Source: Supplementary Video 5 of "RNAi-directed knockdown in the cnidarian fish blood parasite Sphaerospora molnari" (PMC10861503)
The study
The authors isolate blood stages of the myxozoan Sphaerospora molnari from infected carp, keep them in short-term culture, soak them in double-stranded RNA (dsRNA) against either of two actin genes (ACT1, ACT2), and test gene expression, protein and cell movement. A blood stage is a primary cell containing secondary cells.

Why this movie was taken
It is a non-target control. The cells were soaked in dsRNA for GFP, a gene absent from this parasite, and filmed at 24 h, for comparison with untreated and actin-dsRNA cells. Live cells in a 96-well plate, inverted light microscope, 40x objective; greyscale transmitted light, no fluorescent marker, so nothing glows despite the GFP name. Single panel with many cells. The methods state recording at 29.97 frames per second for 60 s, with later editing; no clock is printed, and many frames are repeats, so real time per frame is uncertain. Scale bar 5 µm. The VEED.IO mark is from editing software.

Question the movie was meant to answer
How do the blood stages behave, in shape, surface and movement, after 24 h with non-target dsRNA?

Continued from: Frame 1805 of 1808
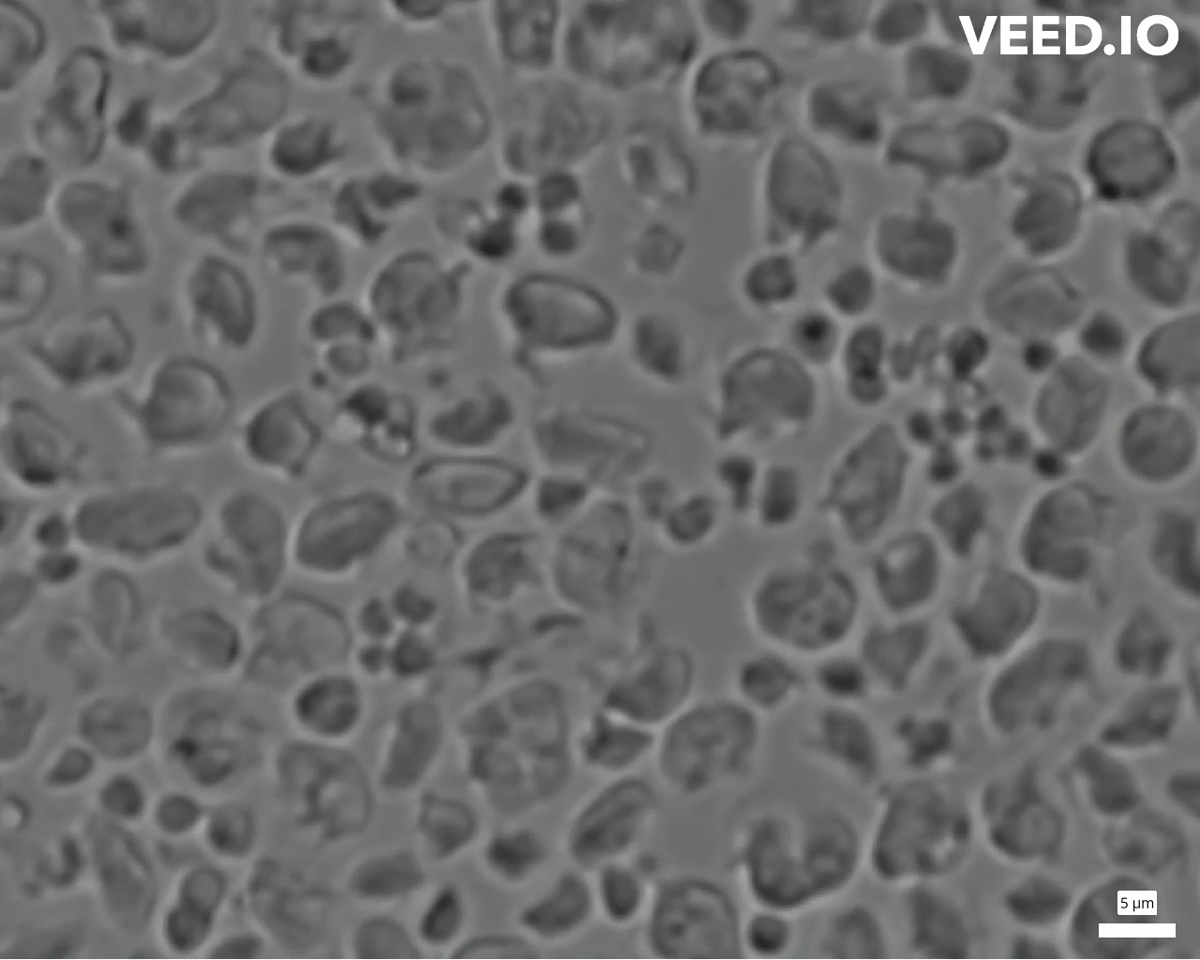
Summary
*Sphaerospora molnari* blood stages are primary cells that carry secondary cells. Through frames 1–1805 (nominally about 60 s; real time uncertain), many kept folding, protruding, smoothing and turning on the spot. This matches membrane fold-induced tumbling, in which short-lived surface folds, dependent on actin and probably myosin, rotate the cell without a leading edge (PMC5159882). Neither protein was labelled here.

By frame 117, tails and stalks had come and gone. Around 353–441, a fold on one large cell rose and fell about every 16–20 frames, nominally 0.5–0.7 s, close to published fold lifetimes. At frames 565–801, some cells became polarised, with a smooth dome opposite a stalk or frayed edge. Waists reversed without division (353, 1485), and cells that turned pale regained crisp outlines (801). Around 1161–1485, some cells narrowed and reopened, as expected of thin, foldable bodies. Near frames 1237–1277, one granule moved inward and back to its cell's rim, probably by rolling, while another cell swung back and forth. Horns and fraying still formed and retracted at 1769–1805. Most cells stayed near the same neighbours; several followed throughout stayed within about one cell length.

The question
The movie answers clearly for shape and surface, and partly for movement. After 24 h with GFP dsRNA, many blood stages are irregular and highly changeable, switching between oval, tapered, folded and lobed forms. Their surfaces make temporary tails, spikes and ragged fringes (frames 117, 565, 961, 1397, 1805). They turn and rock but travel little, while clustered small bodies stay nearly still, which argues against flow. The authors' legend calls this normal fold-induced tumbling, and their untreated 24 h movie likewise shows cells folding and turning in place. Their legend also calls ACT1-dsRNA cells normal at 24 h, reporting lost axial motility with continued folding only at 48 h, so this time point alone may not separate control from knockdown. Uncertain timing and different cell density prevent a reliable speed comparison. Activity varies between cells, and outlines cannot exclude some dead ones. The movie cannot show that dsRNA entered the cells or that actin expression was unchanged.

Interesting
1. A large cell below and right of the tiny-body cluster kept its left side mostly smooth while the other side folded, from about frame 230 to 1805. Published work stresses folds emerging all over the surface, so this could be a lasting cortical polarity, or one side could be held by a neighbour or the plate. Confidence is moderate. Test: live actin labelling with a surface landmark, imaged in 3D.

2. Cells rocked and reshaped vigorously without travelling (1329, 1769). Earlier work found that actin-inhibited stages gathered more leukocytes and lysed more often, so tumbling may keep host cells from attaching (PMC5159882). Low displacement is fairly certain; that function is not tested here. Test: add carp leukocytes to GFP- and actin-dsRNA cells and count attachment against fold rate.

3. Some compact bodies of 3–4 µm by the printed bar changed shape (261), while most clustered ones barely moved. They could be different stages, released secondary cells, or fragments and host cells. The difference is fairly certain; identity is not. Test: parasite-specific labelling, viability dye and tracking from release.

